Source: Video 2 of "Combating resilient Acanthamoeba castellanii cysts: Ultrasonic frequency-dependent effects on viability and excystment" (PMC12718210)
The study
The authors expose cysts (the dormant, walled form) of the free-living amoeba A. castellanii to low- (20 kHz) or high-frequency (500 kHz) ultrasound in water, then return them to growth medium and follow them.

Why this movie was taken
It belongs to a set comparing untreated and ultrasound-treated cysts. The caption gives only the number; from the order in the text this is probably the 20 min low-frequency sample, but this is not certain. No fluorescent marker is described; the image is a single greyscale transmitted-light-type panel with black side borders. Low-frequency samples were filmed in PYG growth medium at room temperature with a 40x objective, about 1,800 images over about 16 h, starting immediately after medium was added. The paper describes mature cysts as double-layered and immature or pseudocysts as single-layered; the small dark clumps are not identified. The clock runs 00:00 to 15:00 and is printed "min", but is probably hours:minutes (about 2 min per distinct frame). No scale bar is visible in the frames supplied.

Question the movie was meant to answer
What do the cysts do over time in growth medium, and does any cell change shape, leave its wall or move?

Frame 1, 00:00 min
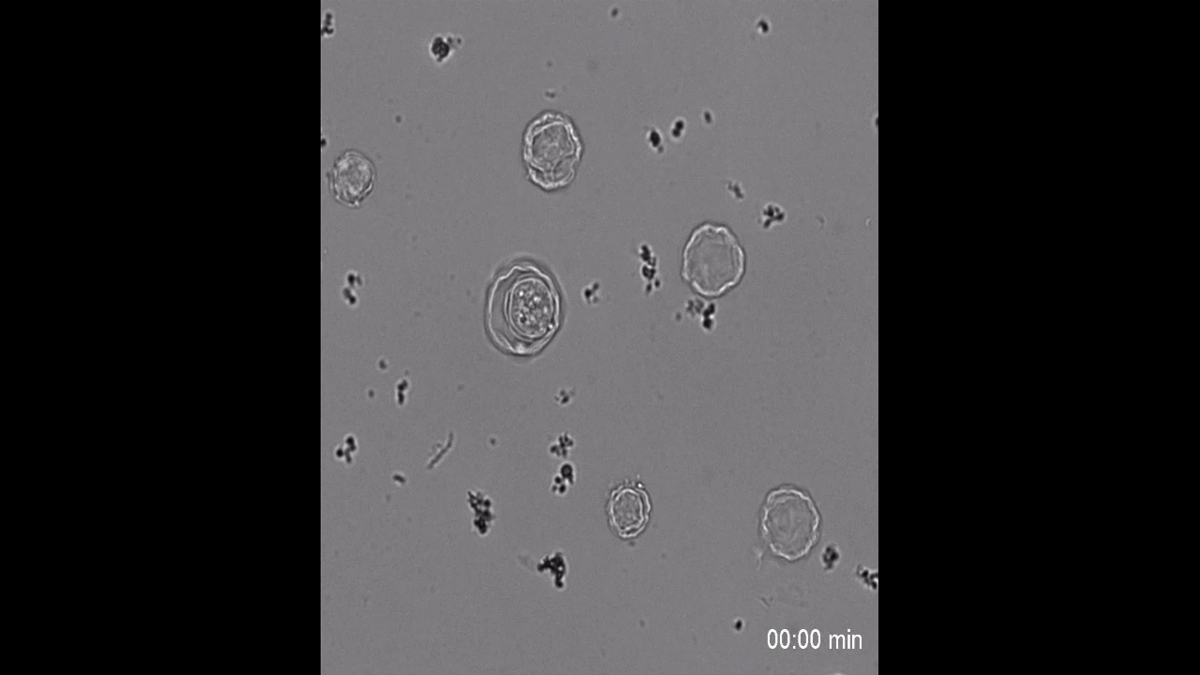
Acanthamoeba survives starvation and stress by rounding up, losing water and sealing its slowed cytoplasm inside a cyst wall. In mature cysts, a wrinkled outer ectocyst surrounds a cellulose-rich endocyst, and the two meet at plugged pores, the ostioles. From other work, returning nutrients can wake a living cyst over hours to days: the amoeba regains motility, detaches from the wall, removes a plug and crawls out as a trophozoite, leaving an empty shell. The growth medium here tests whether any cyst can still do this after its treatment, which was probably 20 min of low-frequency ultrasound; cavitation could crack walls or kill the cell inside without breaking them.

At the start all six large bodies are walled, with no pseudopodia or free trophozoite. The largest is the clearest double-walled cyst: its granule-filled cell body sits off-centre within a smooth inner wall, well separated from the rippled outer one. Two others keep a wrinkled outline around pale, nearly uniform contents, so they may be emptied shells or cells that have lost their granular cytoplasm. The remaining three hold some textured material, but their viability is unclear. Intact walls alone do not show life; regained movement or exit would. The small dark clumps remain unidentified.

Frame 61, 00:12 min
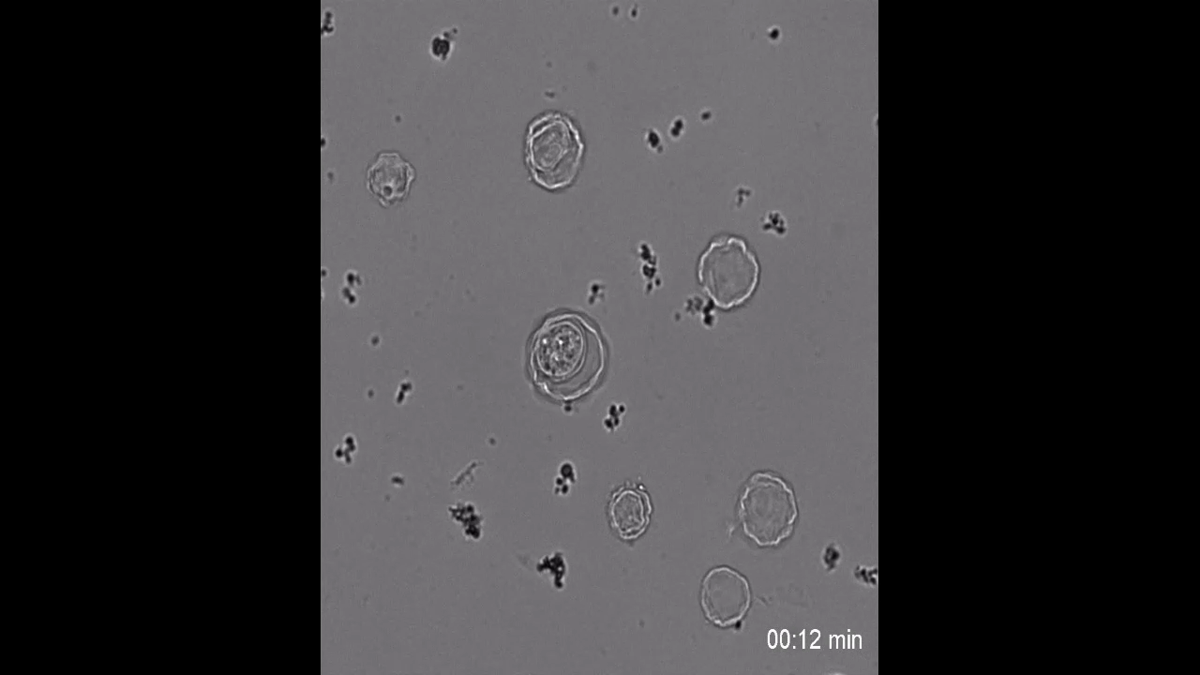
No cyst opens over these twelve clock units: no pseudopod forms and no amoeba leaves. What moves is probably whole cysts being carried and rolled by currents in the fresh medium. Several shift in different directions without extending anything, and some loose clumps travel too, while others stay put, probably stuck to the dish.

In the large double-walled cyst, the granular cell body swaps from one side of the outer wall to the other, and its granules appear rearranged. Rolling would explain both, since the whole cyst moves as the gap switches sides. The enclosed body could also be shifting loosely inside the ectocyst, but its inner wall stays closed and smooth, so this is not evidence of waking.

The small cyst near the edge shifts, turns and looks more angular, and at 00:12 a compact dark spot shows inside it for the first time. A new viewing angle could reveal a fixed structure, but a vacuole in a living cell could look the same; one appearance cannot tell. A seventh, pale, nearly featureless cyst arrives at 00:09, probably by settling or drifting, and comes to rest against a dark particle already lying on the dish. It looks like another emptied shell.

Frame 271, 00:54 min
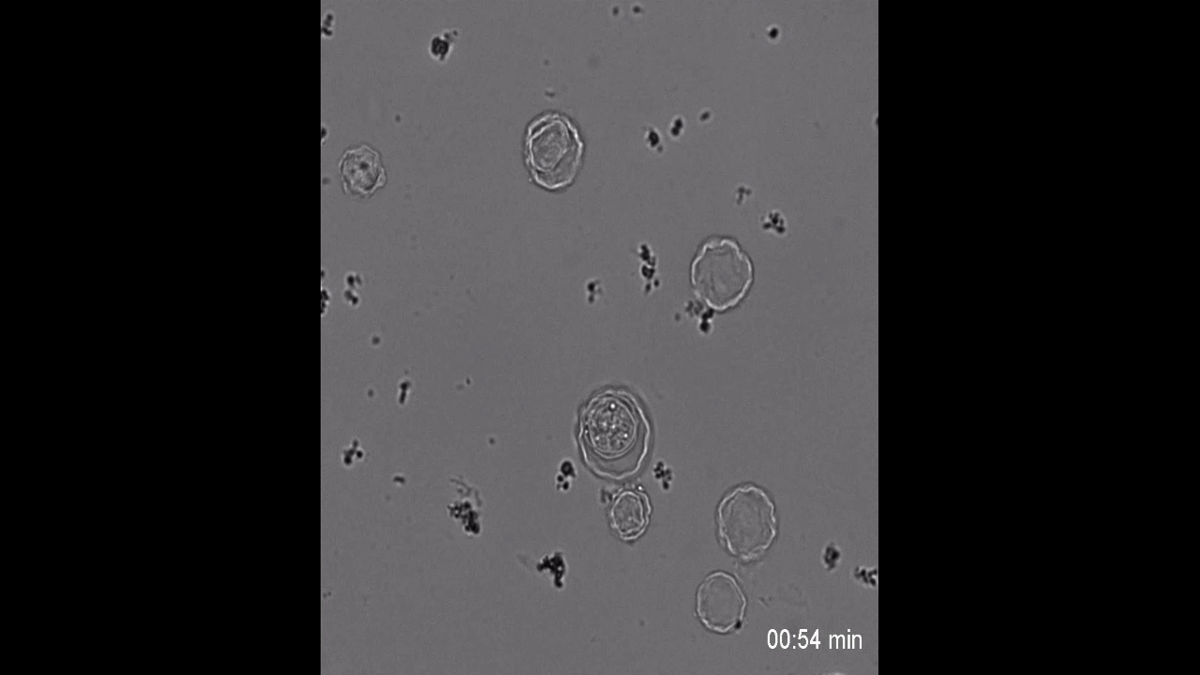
One cyst now behaves as if alive. In the small angular cyst a dark spot is clear at 00:18, gone at 00:27, clear at 00:33, gone again at 00:36 and back by 00:39, changing size and place. After about 00:18 the folded outline stays nearly the same, so turning does not explain the flicker. A contractile vacuole, which collects surplus water and expels it periodically (PMC10100856), is the likeliest cause: it would mean an osmotically active cell still behind its wall, either waking or never fully dormant. A granule moving through focus remains possible.

The other motion is passive. The large double-walled cyst drifts toward its small neighbour, quickly at first, and comes to rest against or just beside it by about 00:33, probably blocked by it or caught on the dish. A loose clump in its path ends up beside it, apparently nudged aside. As this cyst travels, its cell body and the gap beneath it turn together; once it stops, the brightest granule and the gap hold their places through 00:54. This favours rolling over a body sliding loosely inside the ectocyst. Its resting cytoplasm shows no obvious streaming or pulsing vacuole. No wall opens, and the pale cysts remain featureless; the early clock is no reason to call any of them dead.

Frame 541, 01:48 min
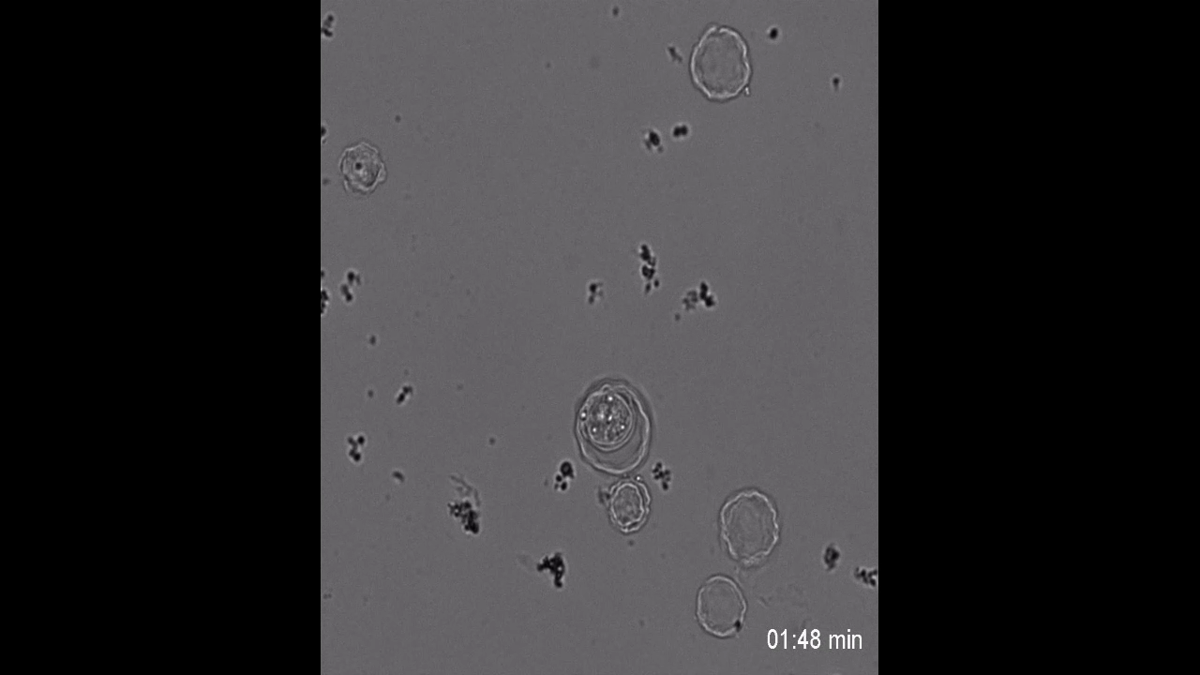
An active amoeba enters the field and hauls cysts about. At 01:24 a flattened, irregular, granular trophozoite shows at the edge, and by 01:27 it lies against the pale wrinkled cyst in the middle, with clumps stuck to it. At 01:30 it is farther up with that cyst still attached. By 01:33 it has left the pale cyst behind and lies over the folded-walled upper cyst, and at 01:36 it is leaving past the nearby edge with a walled, cyst-like body still on it, almost certainly that folded cyst. Adhesion and actin-driven crawling are the probable means of towing. It came from outside the view, so it did not hatch from any cyst seen here; whether it excysted elsewhere or never encysted remains open.

It covers roughly two to three cyst widths between images three clock units apart. That is plausible for crawling over minutes but far too fast over seconds, so the clock is almost certainly hours:minutes.

The small angular cyst's dark spot keeps coming and going behind a fixed outline: gone at 01:12, large at 01:18, gone at 01:39 and back at 01:48. At 01:33 two small spots sit side by side, as small vacuoles due to merge would, which supports a contractile vacuole. The large double-walled cyst stays closed, its granules largely fixed after a small early turn.

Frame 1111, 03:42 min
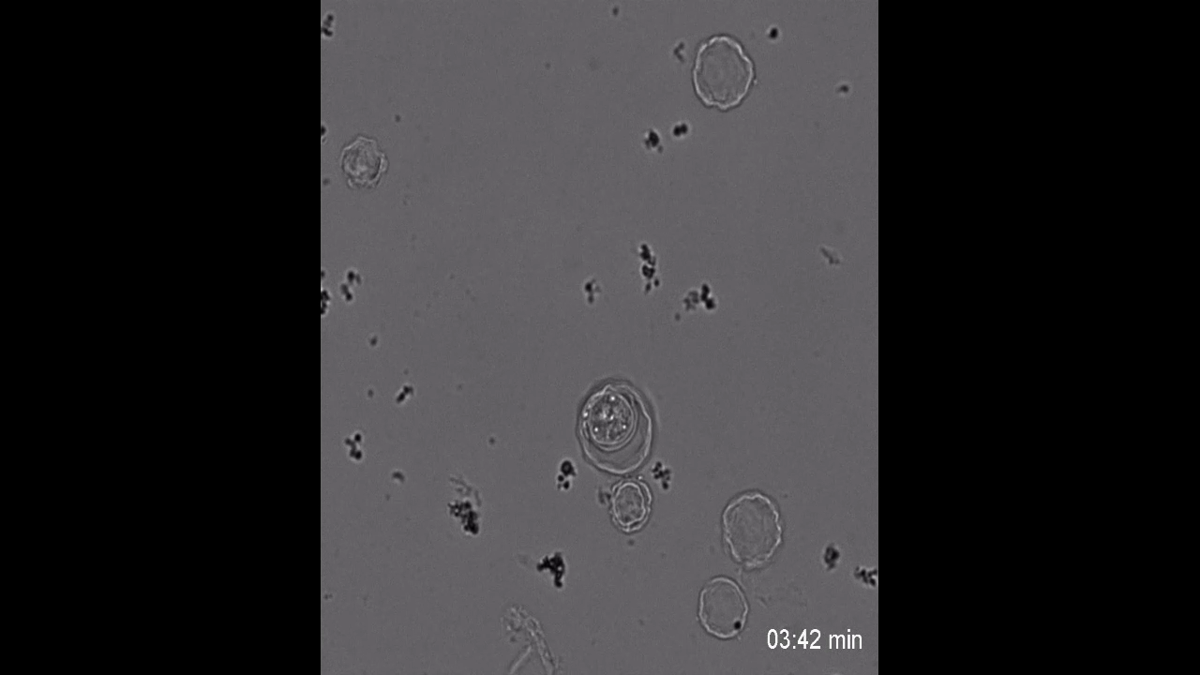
Only the small angular cyst shows signs of life among the closed cysts. Its dark spot keeps cycling: large at 02:12, gone at 02:15, back at 02:18, large at 02:36, gone by 02:42 and alternating until 02:51, while the folded outline stays fixed. From 02:57 to 03:42 no clear spot returns, and only bright patches shift inside. A contractile vacuole pumping in bouts, or leaving the focal plane, fits best; stopping could mean less water to expel rather than death.

In the large double-walled cyst, the granules and the gap beneath the cell body keep their arrangement for nearly two clock hours, with no visible swelling, streaming or wall opening. That fits a dormant or dead cell; an excysting amoeba would be expected to start moving inside its wall first. The uppermost pale cyst creeps downward early on, and a speck on its rim swings around with it, so the shell is turning passively.

At 03:39 a trace appears at the edge, and by 03:42 a translucent, branched body with a granular strip has entered. It is probably a second trophozoite reaching in, though a drifting fragment is not excluded until it is seen to reshape.

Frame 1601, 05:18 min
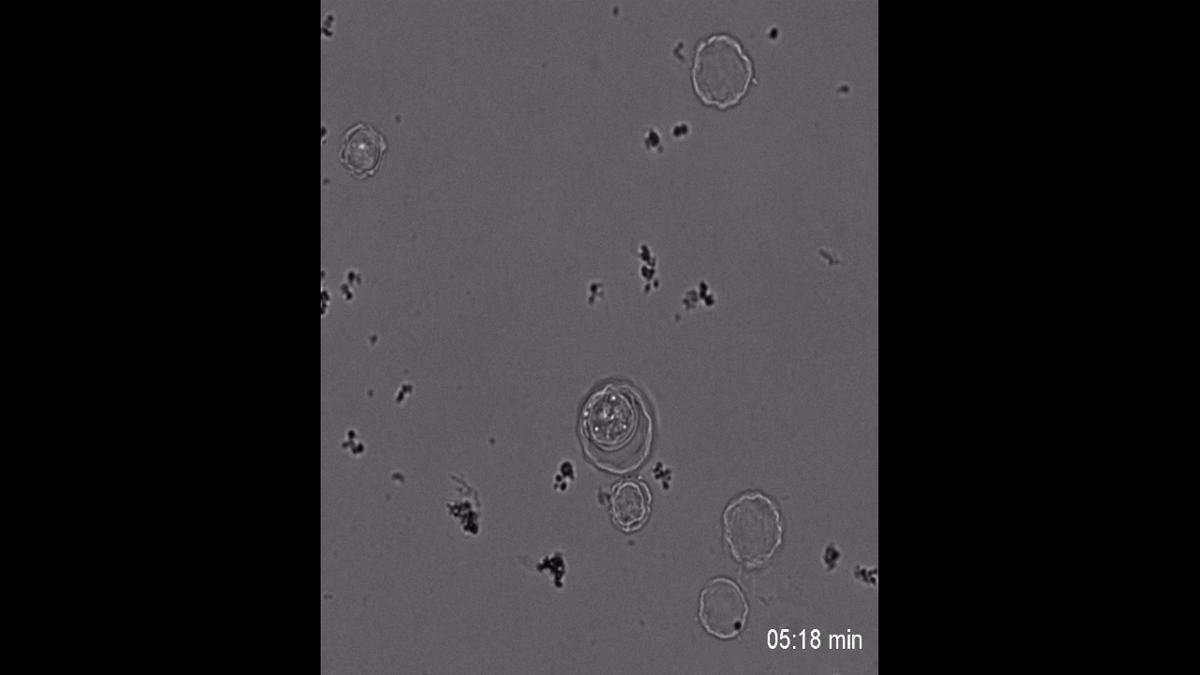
A living amoeba crosses the dish while the visible cysts stay closed. By 03:51 the body that entered at the edge is wholly in view: a flattened, granular trophozoite with a long side process, reshaping as it travels and bending around the clumps it meets. It leaves past the far edge between 04:48 and 04:51. Neighbouring cysts and clumps hardly move as it passes, so a current did not carry it. Actin-driven protrusion and adhesion are the likely motor. Its elongated, branched form is unlike the compact trophozoite at 01:27, but it could be the same cell. Its origin is unseen, so it does not show that any cyst here hatched.

The large double-walled cyst keeps its granules and gap in place, with no sign of waking. The small angular cyst stays near its place until about 04:42; then, as the amoeba leaves beyond the edge nearby, it turns to a new profile and moves by about a third of its width by 05:15. Contact with the unseen amoeba could have done this, but that is a guess. Inside it no clear dark spot shows, yet bright patches change place from image to image even before it turns, so its cytoplasm is probably still moving.

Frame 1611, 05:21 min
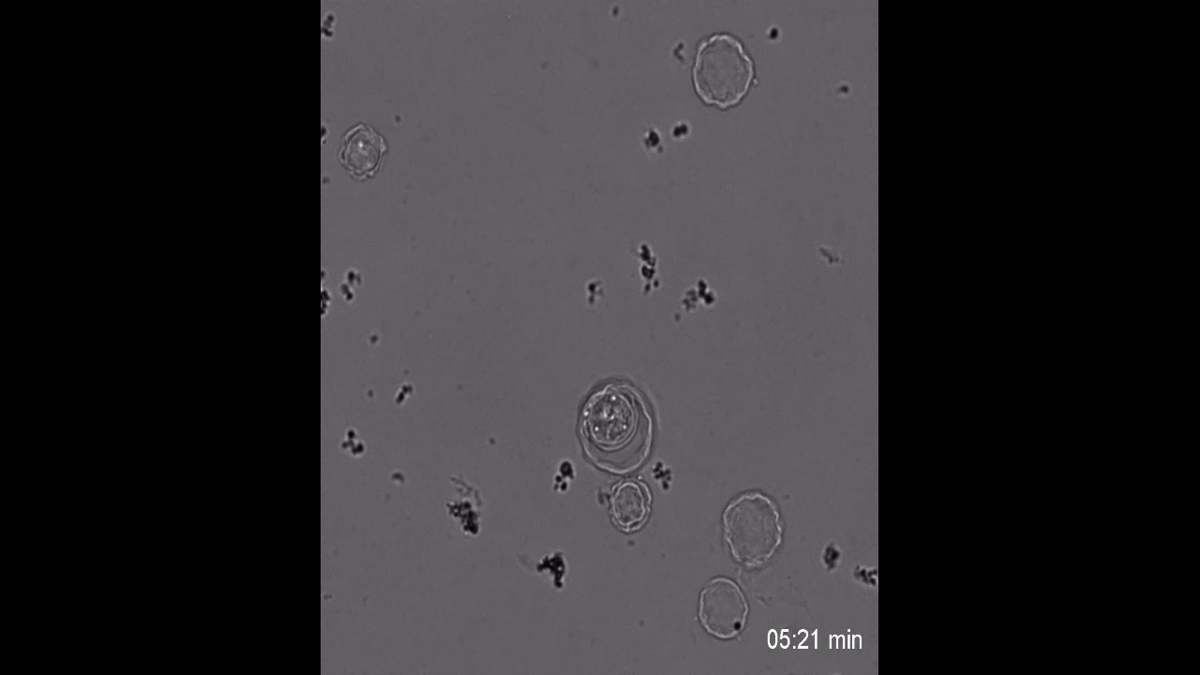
The system did not visibly change over these three clock units. No cyst opens or extends a pseudopod, and no trophozoite is in view. The large double-walled cyst keeps the same granule pattern and the same gap beneath its cell body, so any cytoplasmic movement inside it is too slight to see, which fits either dormancy or death. The small angular cyst keeps its bright central spot in place, so its recent change in appearance has at least paused.

With the crawling amoeba gone, the cysts and clumps hold almost exactly still. This suggests that currents are now weak, and it supports the idea that some of the larger displacements earlier came from contact with a trophozoite. An interval this short says nothing new about viability: excystation would probably take much longer to become visible.

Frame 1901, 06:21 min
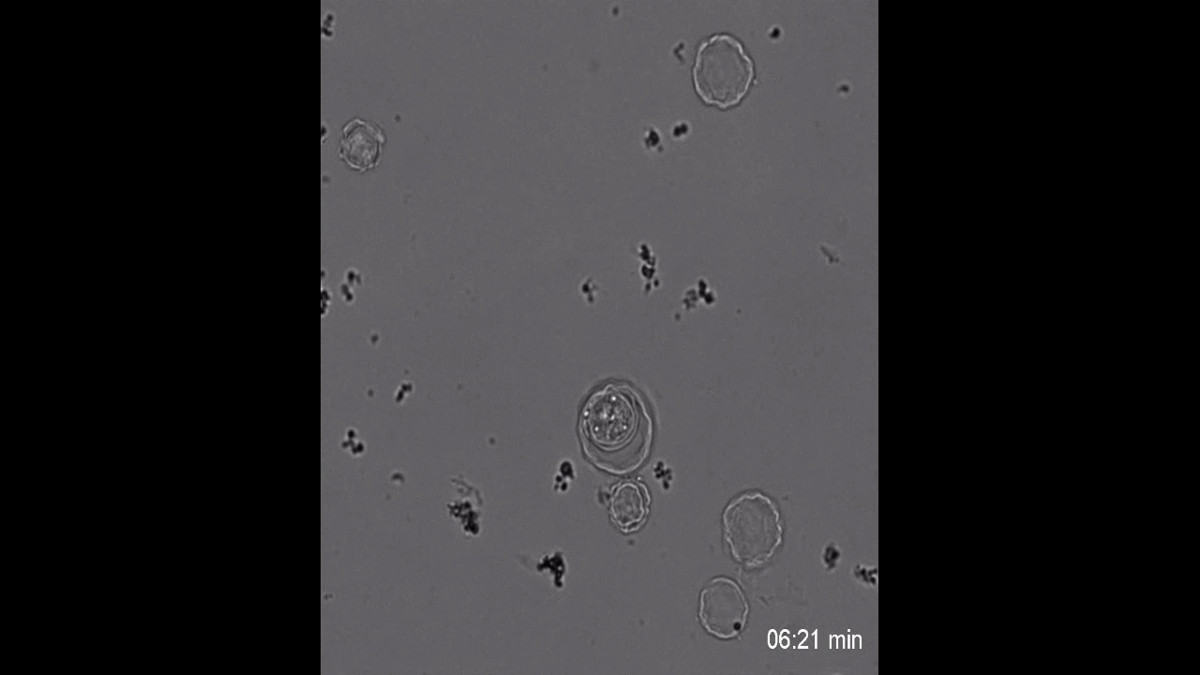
The visible cysts stay closed for another clock hour, and no trophozoite is in view. In the large double-walled cyst, the cell body keeps its granule pattern and its position against the outer wall, with no lasting rearrangement, swelling or thinning of the wall. Its cytoplasm therefore shows no sign of the motility expected before excystation. More than six hours in medium is still within the delay a living mature cyst can show, so dormancy and death remain equally open for it.

The small angular cyst is different. It shifts slightly and settles into its present folded profile by about 05:36, and after that its wall holds still while its contents do not: bright patches single, pair up, fade and return, as at 05:51 and 06:06. The neighbouring cyst's contents stay fixed through the same images, so focus cannot explain this. The cytoplasm inside is probably moving, although no clear dark vacuole-like spot shows in this hour. The other cysts and most clumps barely move, so any current is weak. The pale cysts remain featureless, still consistent with emptied shells.

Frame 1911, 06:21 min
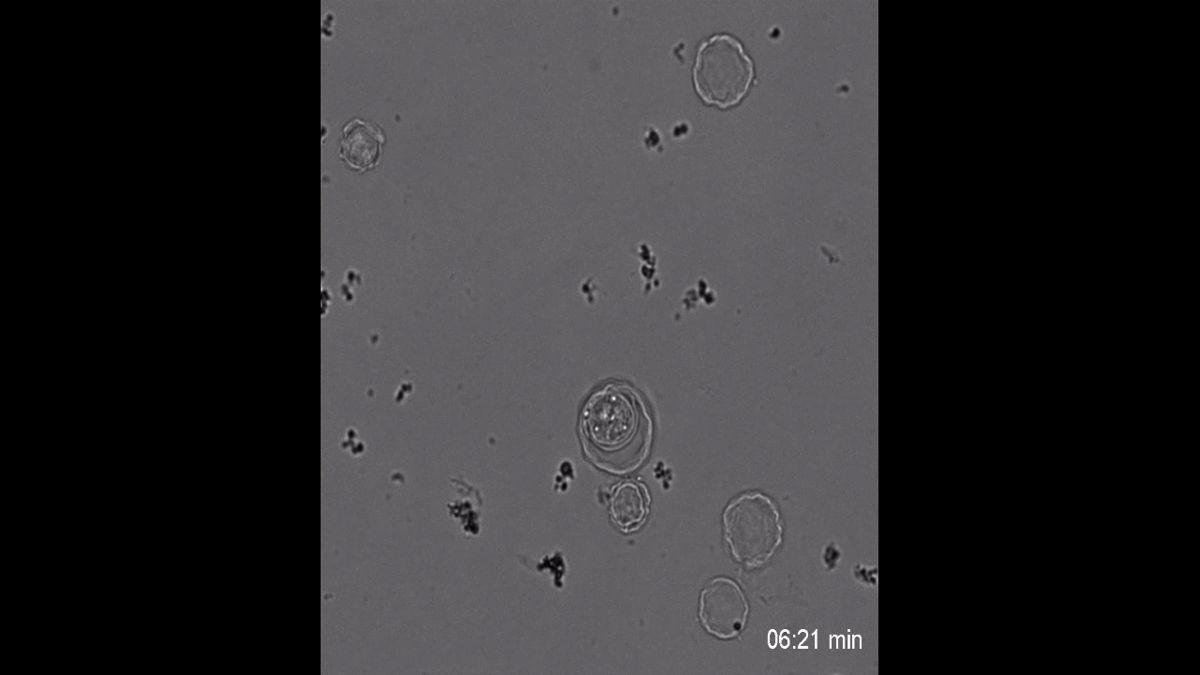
The cysts did not visibly change. The clock still reads 06:21, so this is effectively the same moment and cannot test for waking, streaming or death. In the large double-walled cyst, every bright granule and the gap beneath the cell body hold their places, and no wall opens or trophozoite appears.

The small cyst touching or nearly touching it deserves attention: it has two wrinkled layers close together around textured contents, so it is probably also a mature cyst that has kept some cytoplasm. That makes it a second candidate for excystation, unlike the pale, nearly featureless cysts, though texture alone does not show that it is alive.

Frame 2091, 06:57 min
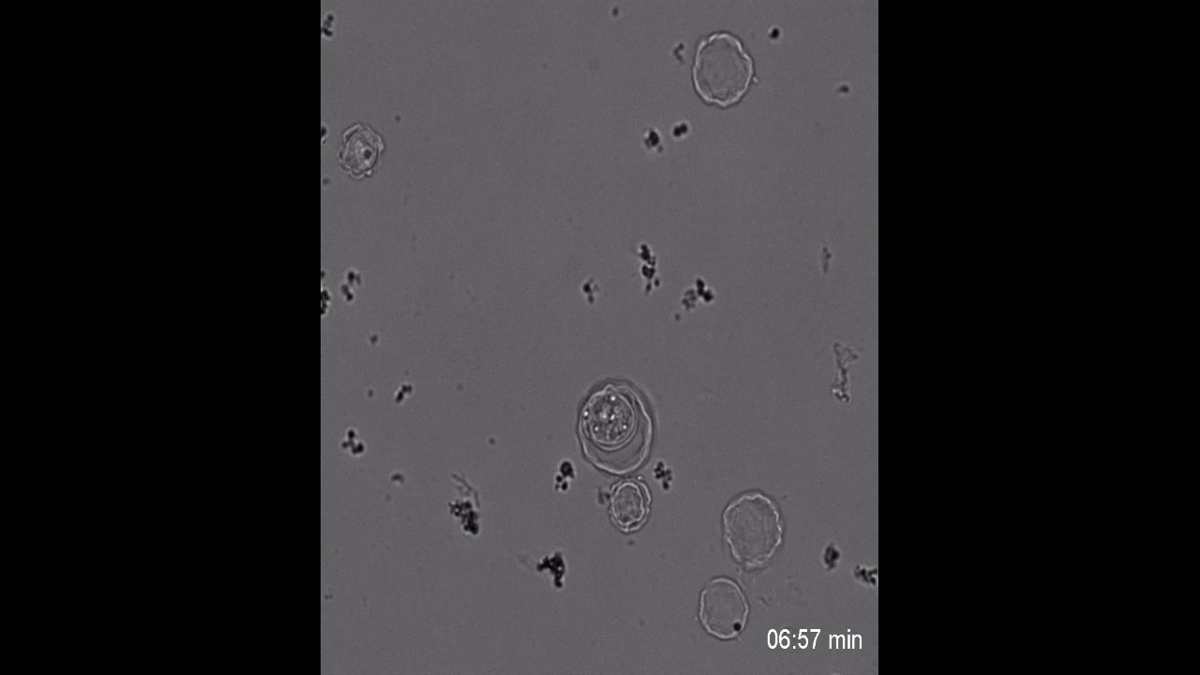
The small angular cyst is pulsing again. A small dark spot shows at 06:33, is gone at 06:39, returns at 06:42 and 06:48, vanishes at 06:51, appears as two touching spots at 06:54 and as one larger spot at 06:57, all behind a fixed outline. Small vacuoles merging into a contractile vacuole would give this sequence, which would mean a living, water-pumping cell; images three clock units apart cannot give its true rhythm.

A trophozoite is probably entering the dish again, while every visible cyst stays closed. A first trace appears at the edge by 06:51, and by 06:57 a thin, translucent body with a forked end and a granular opposite end lies fully inside the field. The cysts and nearly all clumps hold still, so a current is an unlikely carrier and actin-driven crawling is the better guess. A drifting wall fragment is not excluded until it is seen to reshape. It comes from outside the view, so it did not hatch from any cyst here. The large double-walled cyst keeps its granules and gap in place, still without signs of waking.

